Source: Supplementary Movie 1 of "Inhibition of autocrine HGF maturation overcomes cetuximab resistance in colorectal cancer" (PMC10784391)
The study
The authors grow human colorectal cancer cells as colonies in 3D type I collagen and test how HGF, the ligand of the receptor MET, bears on colony growth, colony shape and the response to cetuximab, an antibody that blocks EGFR.

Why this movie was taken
It compares two lines under drugs that act on EGFR or MET. CC is a line derived from HCA-7 cells; CC-HGF is CC stably overexpressing GFP-tagged human HGF. Top row CC, bottom row CC-HGF. Columns, left to right: CTL (control), CTX (cetuximab, 3 µg/ml), CRIZ (crizotinib, a small-molecule MET/RON inhibitor, 0.25 µM) and CTX/CRIZ (both). The eight panels are greyscale and look like transmitted light; no fluorescent marker is shown. Colonies were imaged for 12 days with treatment ongoing. The frame interval is not stated and no clock is printed. Scale bars 145 µm.

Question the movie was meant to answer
How do the growth and shape of CC and CC-HGF colonies develop over time with no drug, each drug alone, or both together?

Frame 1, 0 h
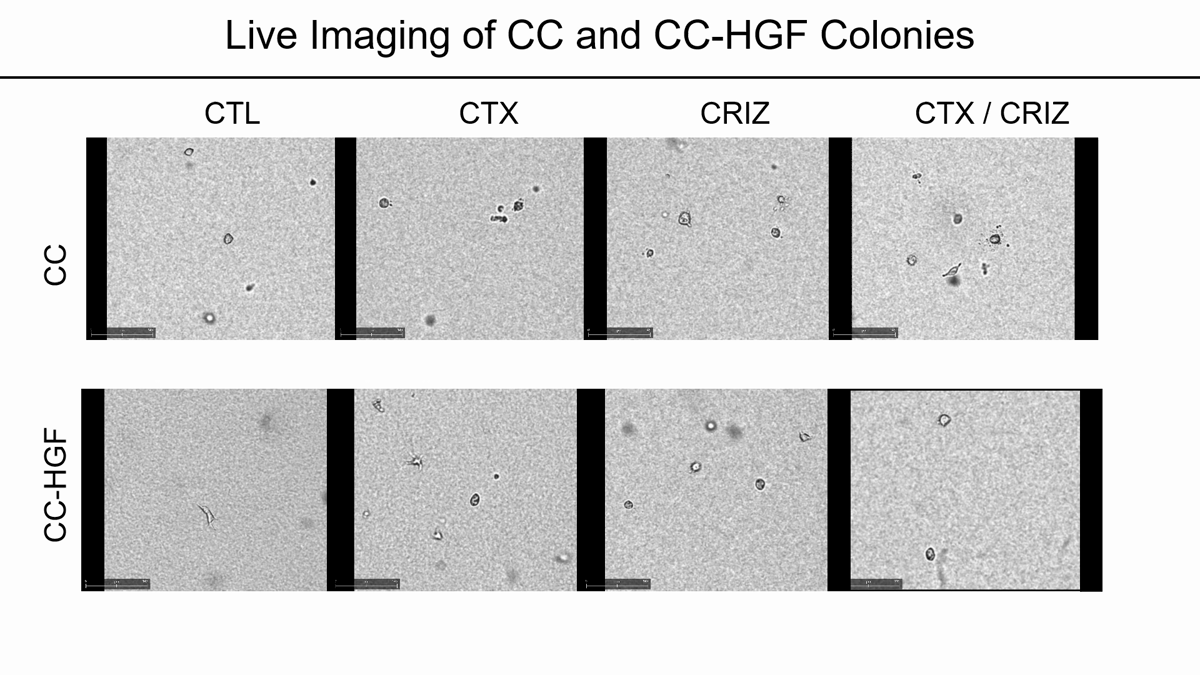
Each panel holds human colorectal cancer cells in type I collagen, where a single epithelial cell must survive, divide and keep its daughters attached to build a colony. In earlier work, CC cells in collagen formed smooth, hollow colonies of polarised cells and depended on EGFR signalling, so cetuximab, which blocks ligand binding to EGFR, should remove much of their growth drive. CC-HGF cells secrete their own MET ligand. In other epithelia, HGF loosens cell contacts, promotes protrusion and invasion, and feeds the same RAS-MAPK and PI3K pathways as EGFR, so it could bypass cetuximab. Crizotinib blocks the MET and RON kinases, testing whether any such rescue or shape change needs them.

At this point no colony exists in any condition. The cells are sparse, mostly single and about 20-25 µm across, and many are rounded, as expected before they have multiplied in the gel; blurred ones lie at other depths. A thin, elongated cell in untreated CC-HGF could reflect HGF-driven spreading, but a spindly cell also appears among CC cells under both drugs, so shape does not yet separate the lines. Small dark bodies may be dying cells or fragments. Starting numbers differ between panels, so growth is best judged colony by colony.

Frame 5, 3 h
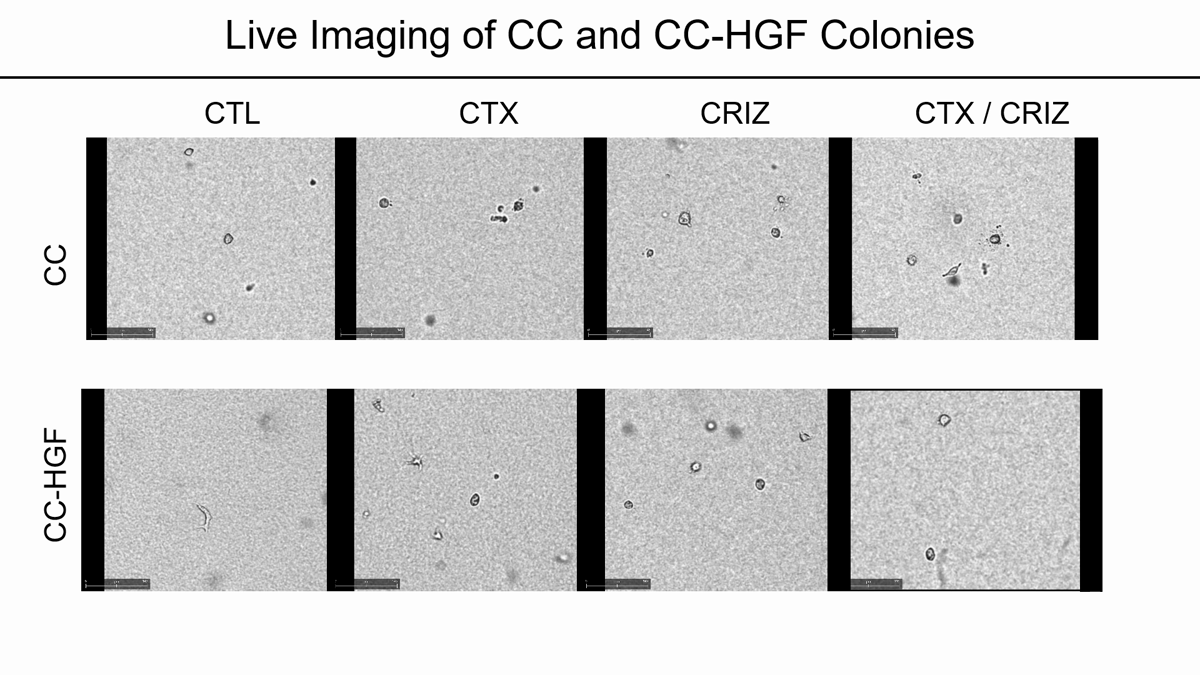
The untreated CC-HGF cell is actively remodelling its protrusions. Its upper tip stays almost in place while the body bows and the opposite end swings sideways and spreads into a broader, slightly forked foot. The cell is now about 55-60 µm long, tip to foot. This is probably actin-driven extension with adhesions gripping collagen at one end while the other probes for new hold. Autocrine HGF acting through MET, and then Rac and PI3K, could drive this, but one cell cannot show it. It has not divided or clearly travelled, so this is shape change, not growth.

The other seven panels still display their 0 h images, so their stillness says nothing about the cells: neither drug action nor a quieter CC line can be read from it. One of those held images shows a many-pointed CC-HGF cell under cetuximab whose spikes were already out at 0 h. The untreated CC-HGF cell shows no sign of building a colony yet.

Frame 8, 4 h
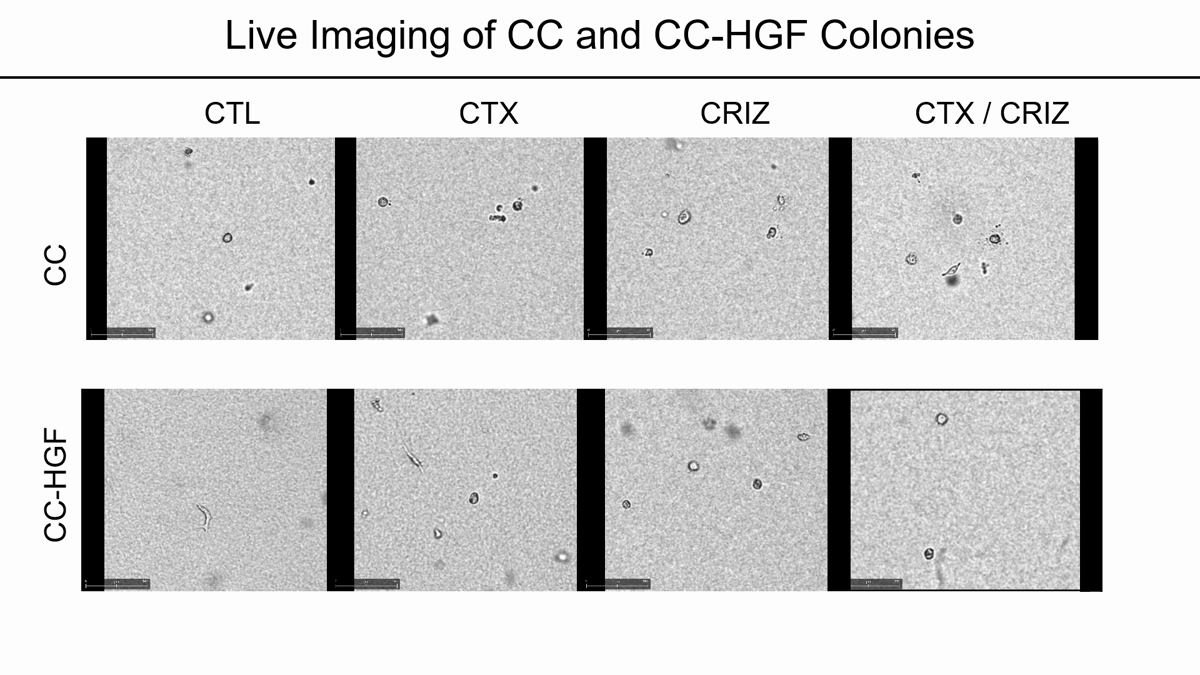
Under cetuximab, the many-pointed CC-HGF cell has polarised. Its short spikes are gone, and it is now a thin spindle roughly 80 µm long, about twice its earlier span, with a tapering process at each end. Actin assembly has probably become concentrated at two opposite poles while the side protrusions retracted, with integrins gripping and aligning collagen along that axis. EGFR blockade therefore does not prevent this spreading. Autocrine HGF acting through MET could sustain it, but that remains a guess from one cell.

CC cells under crizotinib also change shape: one loses its lower point and becomes oval with a tapered upper end, and two neighbours look longer. Modest reshaping thus continues with MET inhibited.

These are the first new images of the drug-treated cells, so all these changes arose within one imaging step. Untreated CC-HGF is the panel held still this time, so its stillness is not informative and timing should not be compared closely between panels. No cell has clearly divided.

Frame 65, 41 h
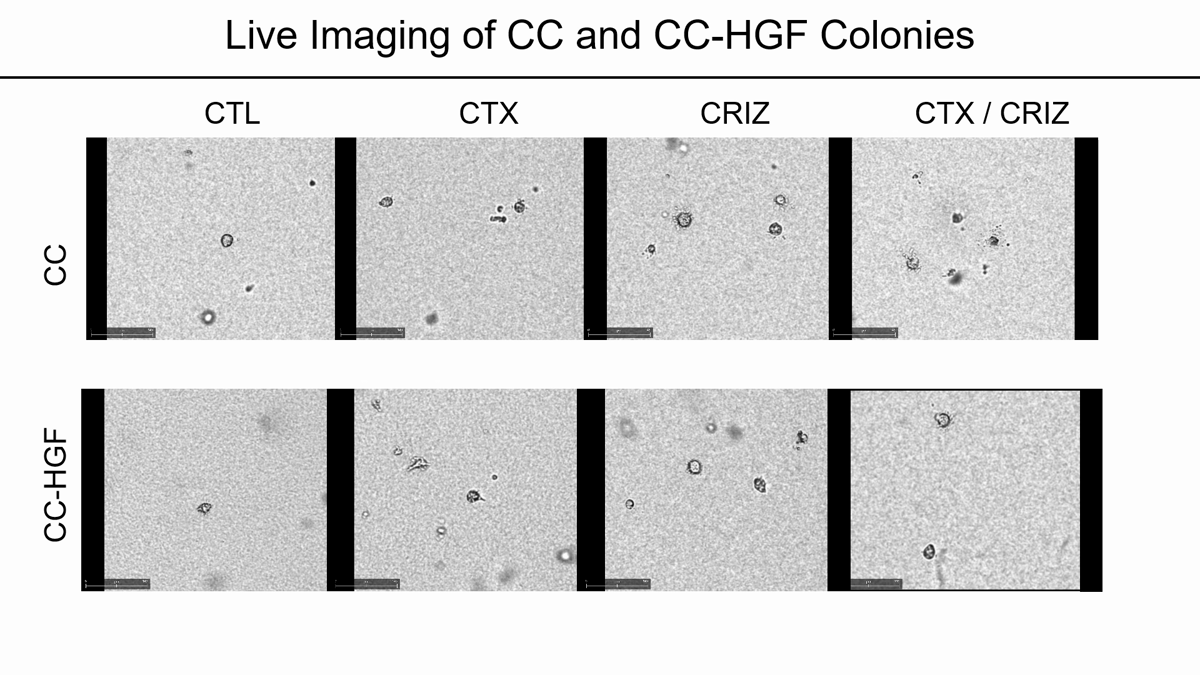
Some cells are starting to build colonies while others fail. The long untreated CC-HGF cell gives up spreading: it rounds up by 10 h and stays a smooth sphere until about 27 h. It then becomes two-lobed with a narrow waist at 31-35 h, probably its first division, and sends out a brief spike at 39 h from a lumpy body roughly 30 µm across. Its early elongation was transient rather than a fixed HGF-driven shape.

Under cetuximab, the CC-HGF spindle shortens, then parts between 29 and 31 h into a small body and a larger spiky one, probably a division although a pinched-off fragment is possible. Another cell there extends a point, so protrusion continues despite EGFR blockade.

With crizotinib alone, a CC cell swells gradually to about 40 µm, its edge finely fringed, and a central CC-HGF cell also enlarges. MET inhibition therefore does not stop early growth. In earlier work crizotinib left ERK activity in CC cells largely intact while cetuximab lowered it (PMC6407678), so EGFR may carry this growth. One CC-HGF cell becomes dark and fragmented late, probably dying.

Under both drugs, the spindly CC cell collapses by 22 h and a neighbour turns granular with debris, suggesting blebbing or death. Yet a CC-HGF cell enlarges slightly and sprouts short projections after 29 h, so suppression is not uniform.

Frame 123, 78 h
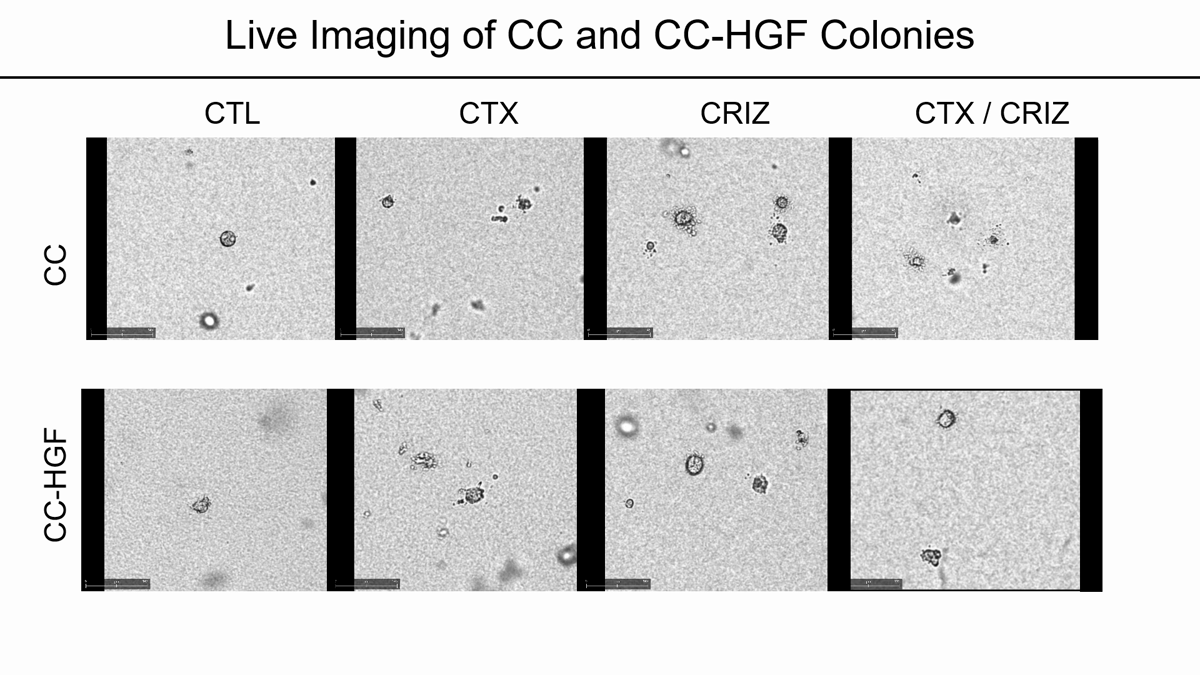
Shape programmes are beginning to separate as surviving cells enlarge. Untreated CC becomes a smooth, round body about 35-40 µm across, while untreated CC-HGF stays lumpy with short, changing projections. Under cetuximab, a CC-HGF cell or small cluster repeatedly extends points from about 45 to 66 h, stretching into a two-ended spindle some 80 µm long at 48 h and a many-armed shape by 56 h. It then draws into a broader, lumpy mass about 50 µm across. Its neighbour also stretches, then becomes a knobbly cluster, probably including daughters. CC under cetuximab stays small or granular. This fits MET signalling bypassing EGFR blockade, though few cells are followed.

With crizotinib, a CC-HGF body becomes a smooth oval of roughly 40 by 50 µm. MET/RON inhibition may let cells hold together and polarise, while EGFR sustains growth; a lumen is not resolved. CC cells also persist, but one sheds vesicle-like bodies from 47 h, suggesting blebbing or partial death.

Under both drugs, CC remains small, dark and granular. However, one CC-HGF body becomes a smooth ring that widens from about 37 to 44 µm, about the size of the untreated CC colony, and another becomes lobed by 78 h, so the combination has not yet stopped every cell.

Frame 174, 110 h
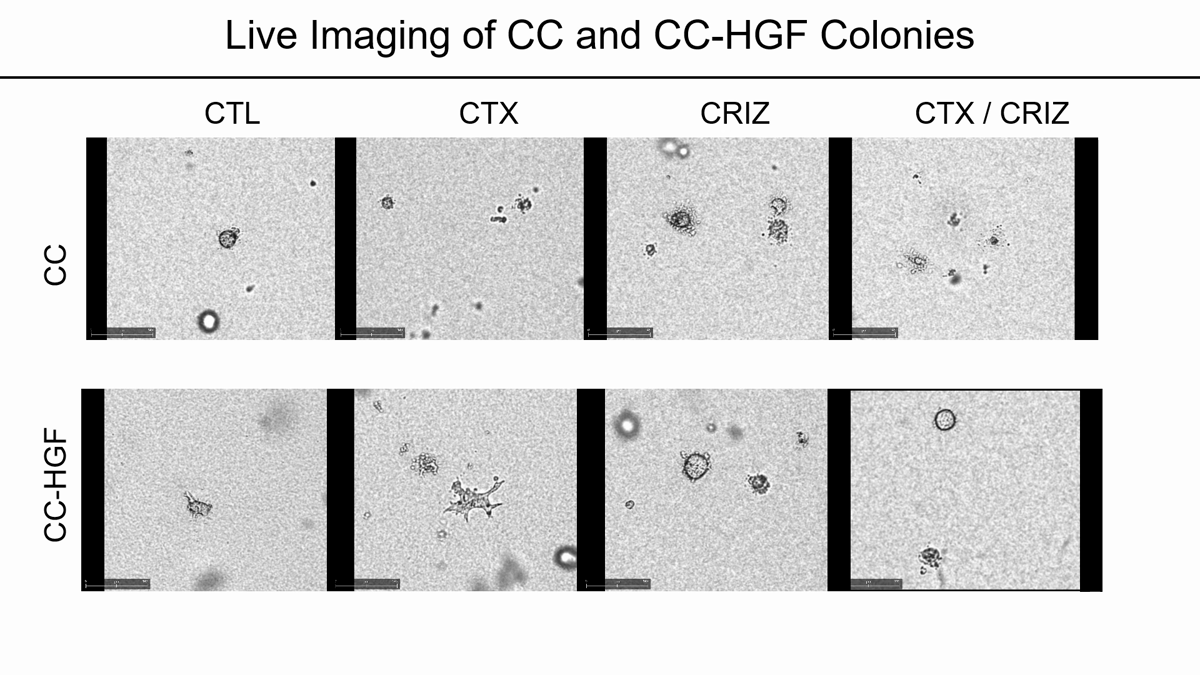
Under cetuximab, one CC-HGF colony switches from compact growth to invasive branching. It elongates by 89 h, sprouts corner points by 94 h, then holds and lengthens arms from 99 h, reaching about 130 µm tip to tip. Unlike the earlier points, these arms persist. Autocrine HGF-MET signalling probably drives actin-based protrusion, integrin grip and perhaps collagen proteolysis despite EGFR blockade. Its neighbour stays knobbly, and untreated CC-HGF extends only a short tapering process, so timing varies between colonies.

With crizotinib, the CC-HGF oval expands to about 60 µm without arms, consistent with branching needing MET/RON activity while growth does not. Round bodies sit on its rim from 104 h, perhaps blebs or extruded cells, and a short point stands on its shoulder from 104 to 108 h before blunting, so protrusion is not abolished.

Untreated CC gains a small knob but remains rounded; CC under cetuximab stays small. Under crizotinib, CC bodies gather vesicles, and one opens into a pale crescent, possibly degenerating. Under both drugs, CC remains granular, with debris spreading around one cell. Yet one CC-HGF body keeps growing there as a smooth ring, from about 44 to 53 µm, faster than the untreated CC colony over the same period, while the lobed one turns dark and granular, suggesting damage.

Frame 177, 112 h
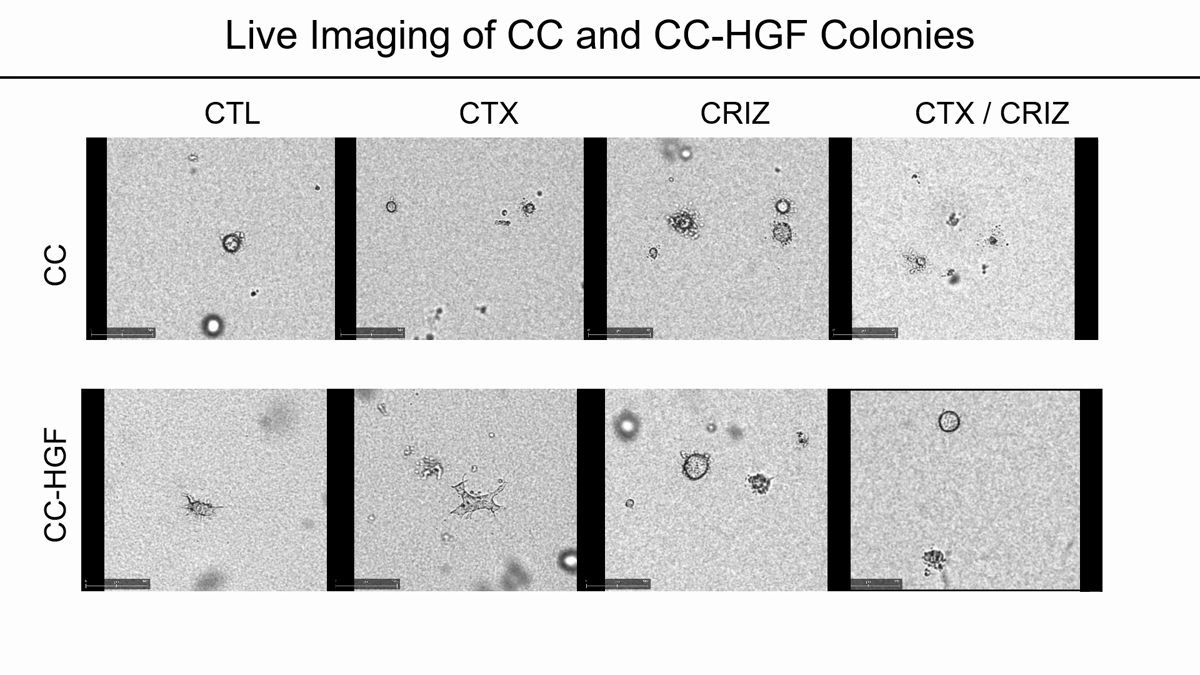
Untreated CC-HGF is now protruding at both ends. Its earlier upper process is less prominent, and the cluster has lengthened sideways, with fine spikes at either end. This is probably actin-driven probing of the collagen, and it makes the untreated colony look more like the cetuximab-treated one, so the spiky shape does not need EGFR blockade.

Under cetuximab, the branched CC-HGF colony keeps its main arms and its roughly 130 µm span. An upper arm now ends in a forked, pointed tip, while the underside points look shorter. The arms are therefore held but still remodelled at their tips, perhaps as integrin adhesions turn over.

Crizotinib-treated CC-HGF remains a rounded body without arms, and the combination panels change little.

The paler centre in untreated CC and the smoother rim under cetuximab coincide with a shift in focus, so they do not establish a lumen or recovery. The crizotinib-treated CC body called degenerating now looks like a closed, bright-centred ring, so that reading is uncertain.

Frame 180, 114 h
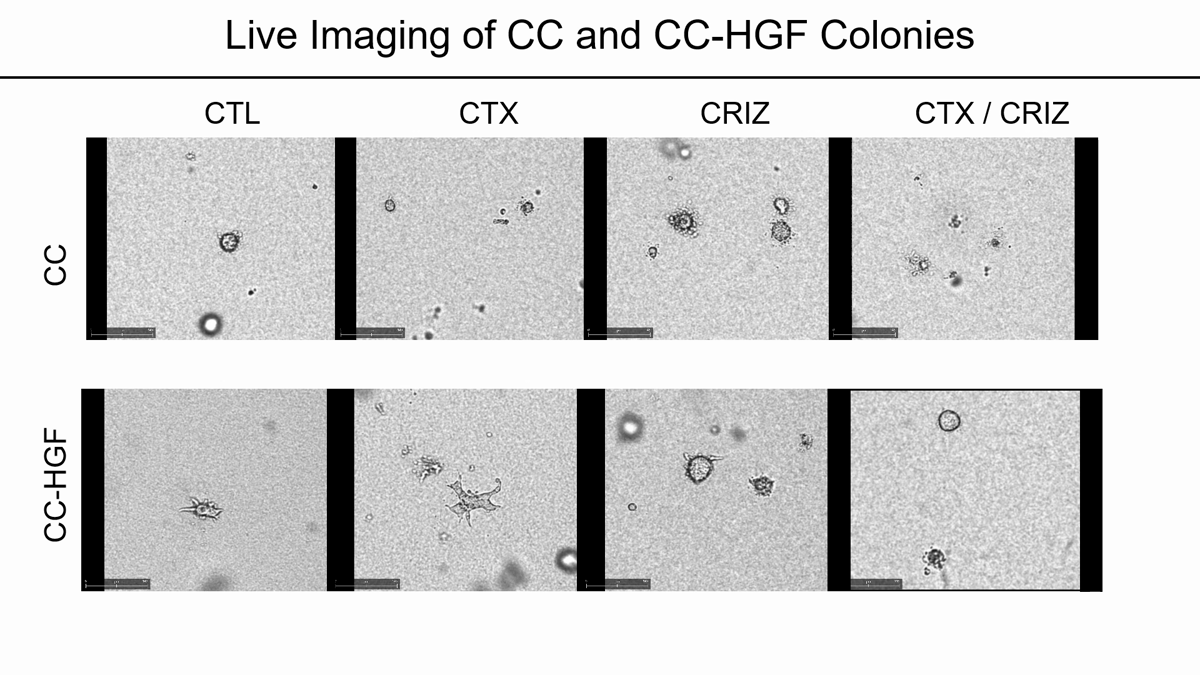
Both CC-HGF colonies that can still signal through MET are rebuilding their protrusions rather than simply getting larger. In untreated CC-HGF, one end now bears a stouter, tapering arm and blunt points line the upper edge, while the fine spike at the opposite end is no longer distinct. The colony spans roughly 95-100 µm tip to tip. Some slender probes have probably been stabilised by actin bundling and collagen adhesion, although a focal shift here may exaggerate the thickening.

Under cetuximab, the branched colony keeps its main arms and extends a pointed process from its underside, so the shortening there at 112 h was not lasting retraction. Tip turnover continues despite EGFR blockade.

With crizotinib, the rounded CC-HGF body sends one straight, thin process about 30 µm long from the shoulder where a shorter point stood at 104-108 h, beside round knobs that were already there. MET/RON inhibition therefore may limit branching without abolishing protrusion, though a single elongating rim cell could look similar.

CC colonies and the combination-treated CC-HGF bodies show no clear growth or shape change over this short step.

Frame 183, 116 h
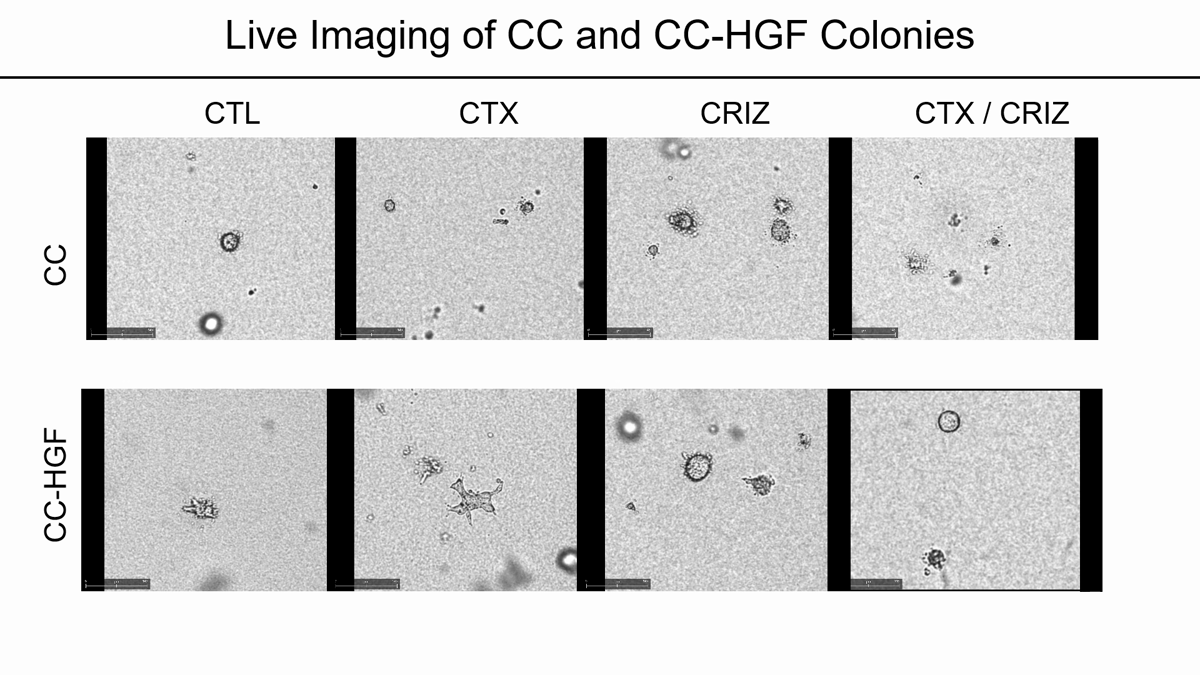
Crizotinib-treated CC-HGF cells are still remodelling their edges, so MET/RON inhibition at this dose has not silenced the motility machinery. The smooth oval loses the roughly 30 µm projection from its upper rim and keeps only rounded stubs. Its darker, granular neighbour puts out a tapered process on the side facing the oval, and a small round cell becomes angular. Residual MET activity, EGFR or integrin signalling to actin could drive this. Nothing here matches the persistent branches under cetuximab, which suggests that MET/RON activity matters more for holding and lengthening an arm than for starting one.

Untreated CC-HGF pulls in from about 95 to 80 µm, with blunter lobes and a remaining pointed end. The stouter arm noted at 114 h was therefore not firmly stabilised. Under cetuximab, the branched colony keeps its arms while their tips reshape.

Under both drugs, one CC body loses its bright-centred core and becomes a loose granular patch. The same core was also loose near 95 h and ring-like again by 110 h, so this is probably continued blebbing in a failing cell rather than a new collapse. The smooth CC-HGF ring, about 55 µm across, is intact.

